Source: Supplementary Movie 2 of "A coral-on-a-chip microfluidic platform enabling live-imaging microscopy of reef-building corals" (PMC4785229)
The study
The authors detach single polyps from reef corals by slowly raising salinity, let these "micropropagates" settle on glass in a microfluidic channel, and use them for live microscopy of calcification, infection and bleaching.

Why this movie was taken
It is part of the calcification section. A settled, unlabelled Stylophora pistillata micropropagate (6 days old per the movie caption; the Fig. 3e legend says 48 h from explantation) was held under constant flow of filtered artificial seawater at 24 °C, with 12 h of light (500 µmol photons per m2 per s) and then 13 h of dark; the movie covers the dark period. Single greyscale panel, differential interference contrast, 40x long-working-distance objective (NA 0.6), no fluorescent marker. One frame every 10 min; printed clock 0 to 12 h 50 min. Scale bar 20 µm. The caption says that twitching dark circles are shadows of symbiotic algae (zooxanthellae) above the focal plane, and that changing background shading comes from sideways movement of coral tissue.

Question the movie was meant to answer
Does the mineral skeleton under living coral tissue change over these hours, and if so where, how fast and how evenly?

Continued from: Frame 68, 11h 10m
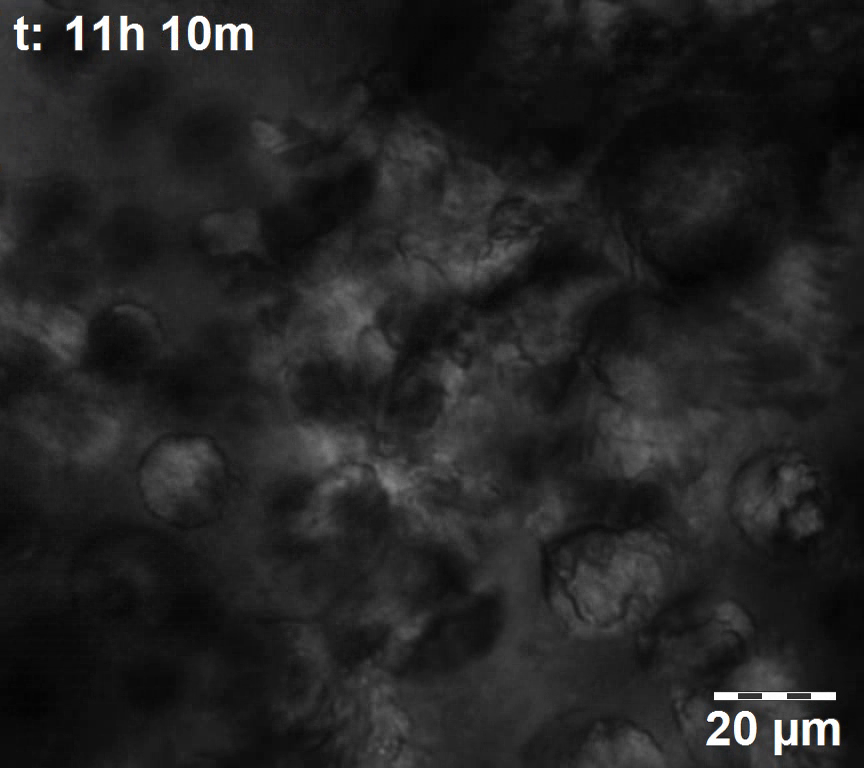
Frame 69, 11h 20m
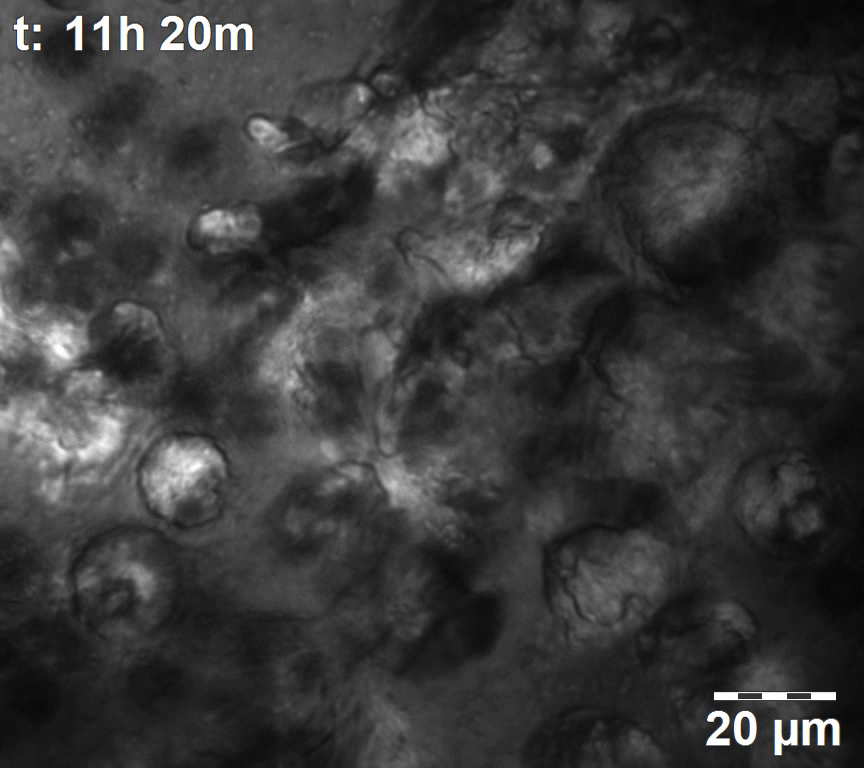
The coral's soft tissue again changes far more than its skeleton. Cover over the outer deposits probably thins or shifts within 10 minutes: the upper small sphere and its neighbouring granular patch brighten strongly together, and the lower sphere, almost lost at 11h 10m, returns with its rim in the same place and at the same size. The mineral had therefore not dissolved. The largest sphere also brightens, but the rounded bodies beyond the fan hardly change, so uneven tissue cover is a better explanation than the lamp.

Above the upper sphere, the curved rim about 12 µm across stays put while the algal shadow slides roughly 2 µm across it, exposing a textured upper part. This strengthens the case for a glass-anchored deposit, though not for recent growth.

The blunt block's end sharpens and lies about 1 µm farther out, continuing its earlier direction. Clearer viewing could produce that step, so continued mineral addition there is plausible but unproven over this interval.

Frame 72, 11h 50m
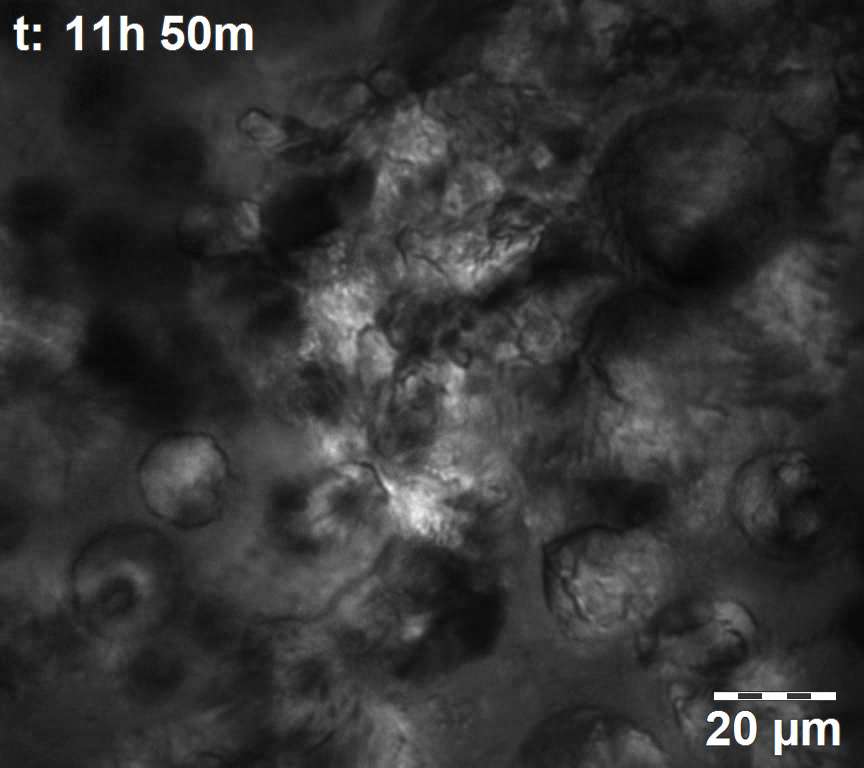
The coral is still adding mineral to the two outer crystals nearly twelve hours into the dark, and the evidence is now stronger. The blunt block's free end moves out by about 1.5 to 2 µm in small steps, near 3 µm per hour, and its pointed neighbour gains about 1.5 µm. Both advance while the tissue above them darkens, so clearer viewing, my caution at 11h 20m, cannot easily explain the gain. The calicoblastic cells there are therefore probably still pumping ions and keeping the fluid supersaturated, at a pace like that of the young deposit earlier. That deposit shows no secure advance now, so growth seems confined to particular faces.

Symbiont-bearing tissue gathers or thickens over this flank: the granular patch fades, and the 12 µm rim holds its place until shade hides it by 11h 50m. The two small spheres keep their outlines. The fan brightens and the curved margin below it returns without measurable growth.

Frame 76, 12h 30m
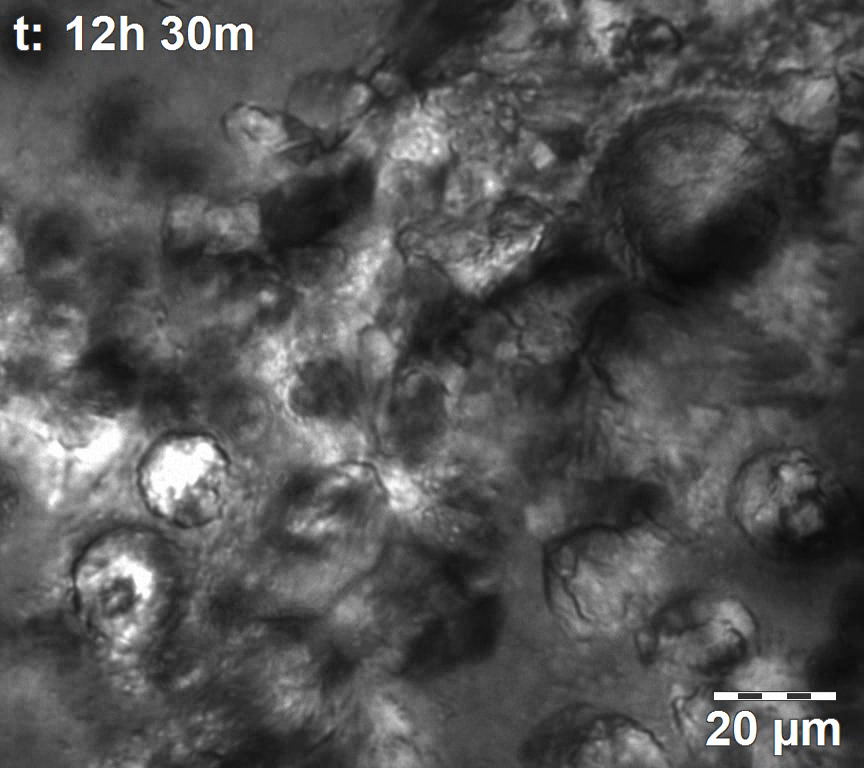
The coral is still extending the two outer crystals past twelve hours of dark, with no sign that mineral addition there is slowing. The free ends of the blunt block and the pointed neighbour each lie about 2 to 2.5 µm farther out than 40 minutes ago, near 3 to 4 µm per hour and, given about 1 µm of reading error, not clearly faster than before. Most of the gain is already evident at 12h 20m, before the strongest brightening. Clearer viewing therefore cannot explain it all, and the calicoblastic cells over these ends are probably still sustaining supersaturation. The young deposit shows no secure advance.

The tissue cover probably thickens until 12h 10m, when both crystals and the lower small sphere are nearly lost, then thins or shifts abruptly. By 12h 30m both small spheres and the patch beside them flare, yet their rims keep their size and place. A thin rounded outline between the pointed crystal and the upper deposits also clears. Its margin has crept outward by about 3 µm since 9h 10m, so it is probably a slowly growing deposit, at under 1 µm per hour, and not only existing mineral unmasked.

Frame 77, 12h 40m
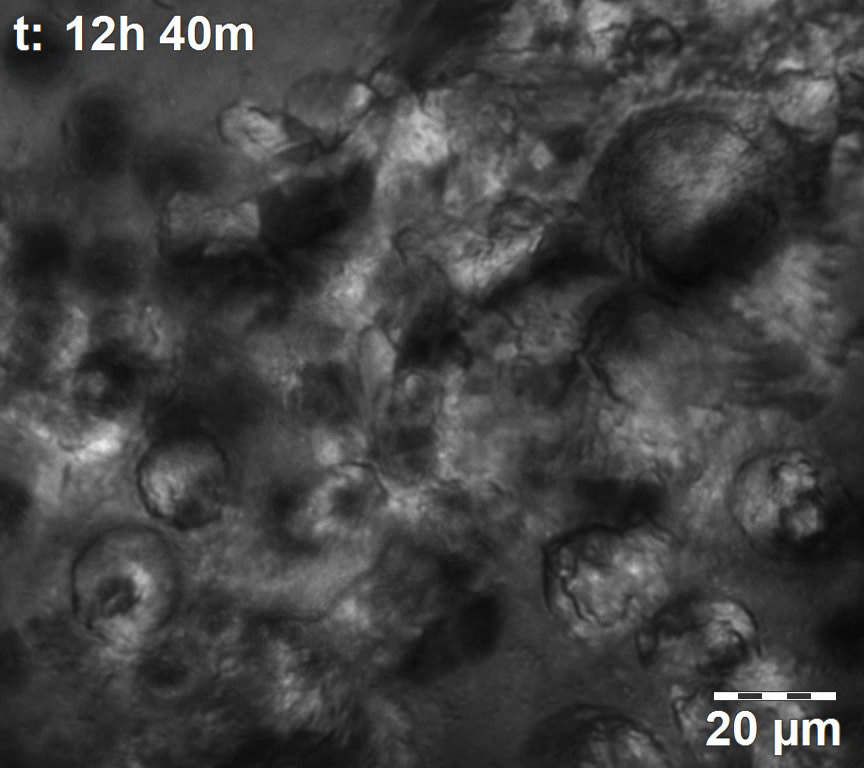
The coral's soft tissue moves back over the outer deposits within these 10 minutes, while the mineral beneath stays put. Both small spheres and the granular patch beside them lose most of their flare. The spheres' rims keep their size and place, so again this is shading rather than dissolution. Deposits on the opposite side dim little, and one there looks sharper, which favours a local change in tissue cover. Algal shadows beyond the two outer crystals shift by about 3 µm, and a broad shadow settles against the upper small sphere, fitting symbiont-bearing tissue flexing or thickening there.

The blunt block and its pointed neighbour each lie about 1 µm or slightly less farther out. That is at the reading limit, but it follows their earlier direction while the tissue darkens, so continued mineral addition is plausible. The young deposit shows no secure gain. The rounded outline beside the pointed crystal holds its place; at its slow pace, no step would be measurable in 10 minutes.

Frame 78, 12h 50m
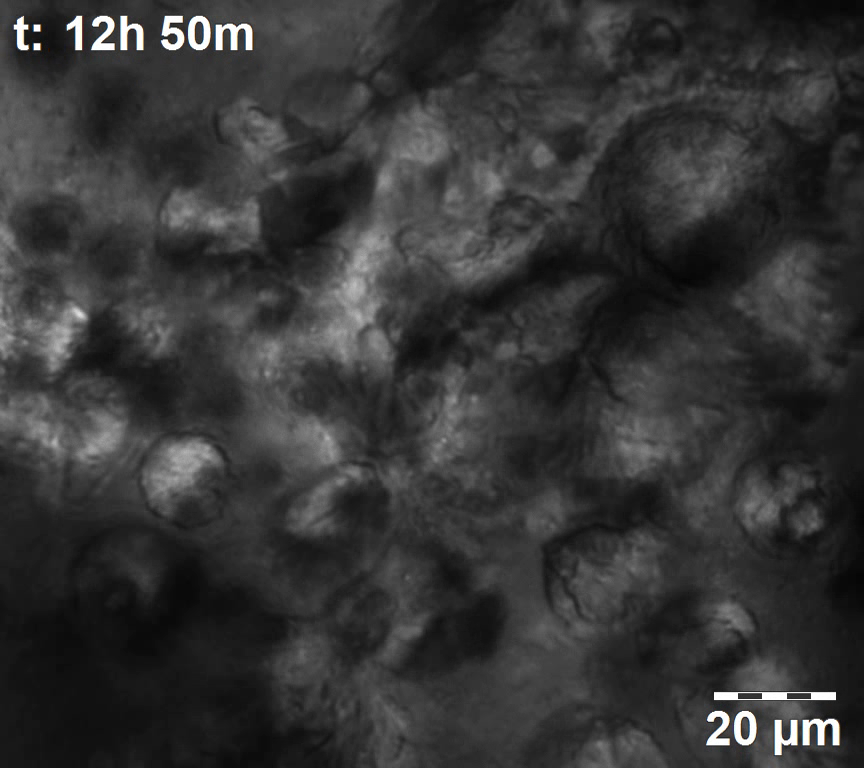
The coral's living cover is still moving as the dark period ends, while its existing skeleton stays fixed. Symbiont-bearing tissue probably gathers or folds over the lower small sphere, which sinks into deep shade, while the upper sphere just beside it brightens. Opposite changes in neighbours rule out lamp dimming alone, and both rims keep their place, so neither has dissolved. Above them, shifting algal shadows expose a rounded body about 10 µm across, possibly the rim lost to shade at 11h 50m.

The blunt block and its pointed neighbour each end about 0.5 to 1 µm farther out, within reading error but in their earlier direction. The young deposit shows no secure gain.

Over the night, then, mineral addition persisted but unevenly: open faces advanced at roughly 1.5 to 4 µm per hour, several at once, while the smooth spheres kept their outlines. Three of the fastest fronts stopped when they reached neighbouring mineral, so space sets where growth can continue. Local control by calicoblastic cells may explain why the spheres stay idle, though thickening along the optical axis would go unseen.

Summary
The coral adds skeleton beneath living tissue throughout the dark period. In corals generally, calicoblastic cells enclose a thin fluid, raise its pH and calcium, and secrete matrix, so aragonite precipitates outside the cells. In *Stylophora pistillata* on glass, that fluid stays about 0.2 pH units above seawater even in the dark (PMC3103511).

At 0m the deposits are separate: a fibrous fan, rounded bodies and patches, with open space between fan and largest sphere. Several faces then advance together into that space. The young deposit moves at 3 to 3.6 µm per hour, the central aggregate's end at about 1.5 to 2, the upper patch's outer end at about 1 rising to 3, and a fibrous bundle from one rounded body at about 1.6. The fronts meet one by one: the bundle at about 4h 30m, the central aggregate's end at about 8h 20m, the young deposit at about 8h 40m. Each stops there. Growth goes on where glass is still open: the upper patch's end, seen later as the pointed crystal, and a blunt block extend outward until 12h 50m. Textured, probably mineral material fills much of the original gap.

The small spheres kept their size. Symbiont-bearing tissue moved over everything, repeatedly shading deposits without dissolving them. Respiration probably powered this growth, but it was not measured. In this species extra oxygen can raise dark calcification to light levels (PMC4034610), so steady flow may have helped.

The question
Largely. The skeleton changes in the dark, and unevenly. Comparing 0m, 6h 20m and 9h 50m shows new deposits joining across the space between fan and largest sphere. Comparing 11h 20m and 12h 50m shows the outer crystals each 5 to 6 µm longer, roughly 3.5 to 4 µm per hour, while the small spheres, about 14 and 18 µm across, did not widen.

Rate is answered for edges only. The rims of the small spheres stay fixed within a fraction of a µm, so the advances are not stage drift. Thickness and mass are unseen, and shading hides or unmasks some margins. Without a light-period comparison, the movie cannot say whether darkness slowed growth.

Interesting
1. Smooth spheres stay the same width beside open glass while angular crystals extend nearby. They may be finished spherulites, thicken only vertically, or differ in mineral or matrix. Not every rounded body is idle: the one adjoining the largest sphere spread a fibrous bundle. The contrast is secure, its cause unknown. Raman mapping, with calcein pulses and confocal sections, would test this.

2. Faces run at a nearly steady pace and stop on contact. The young deposit held about 3 µm per hour for seven hours, then dropped to almost nothing within about 30 min as it met the central aggregate, while open faces nearby kept going. That fits loss of space better than a fading night supply or an active front moving outward. In this species on glass, isolated crystals and bundles join into a continuous sheet farther from the margin (PMC3103511); this may be that joining in progress. I am fairly sure of the stops, less of whether contact closes off the fluid or simply leaves no room. Calcein pulses and pH-dye imaging at a closing contact could test it.

3. One rounded body at the lower right gains an angular corner, mostly between 5h and 9h, kept through 12h 50m, with little widening. A dark deposit grew out beside it over the same night. It might be acquiring a faceted overgrowth or recrystallizing; focus could contribute. Confidence is moderate for the corner, low for the cause. Polarized z-stacks followed by electron microscopy of the same body would help.

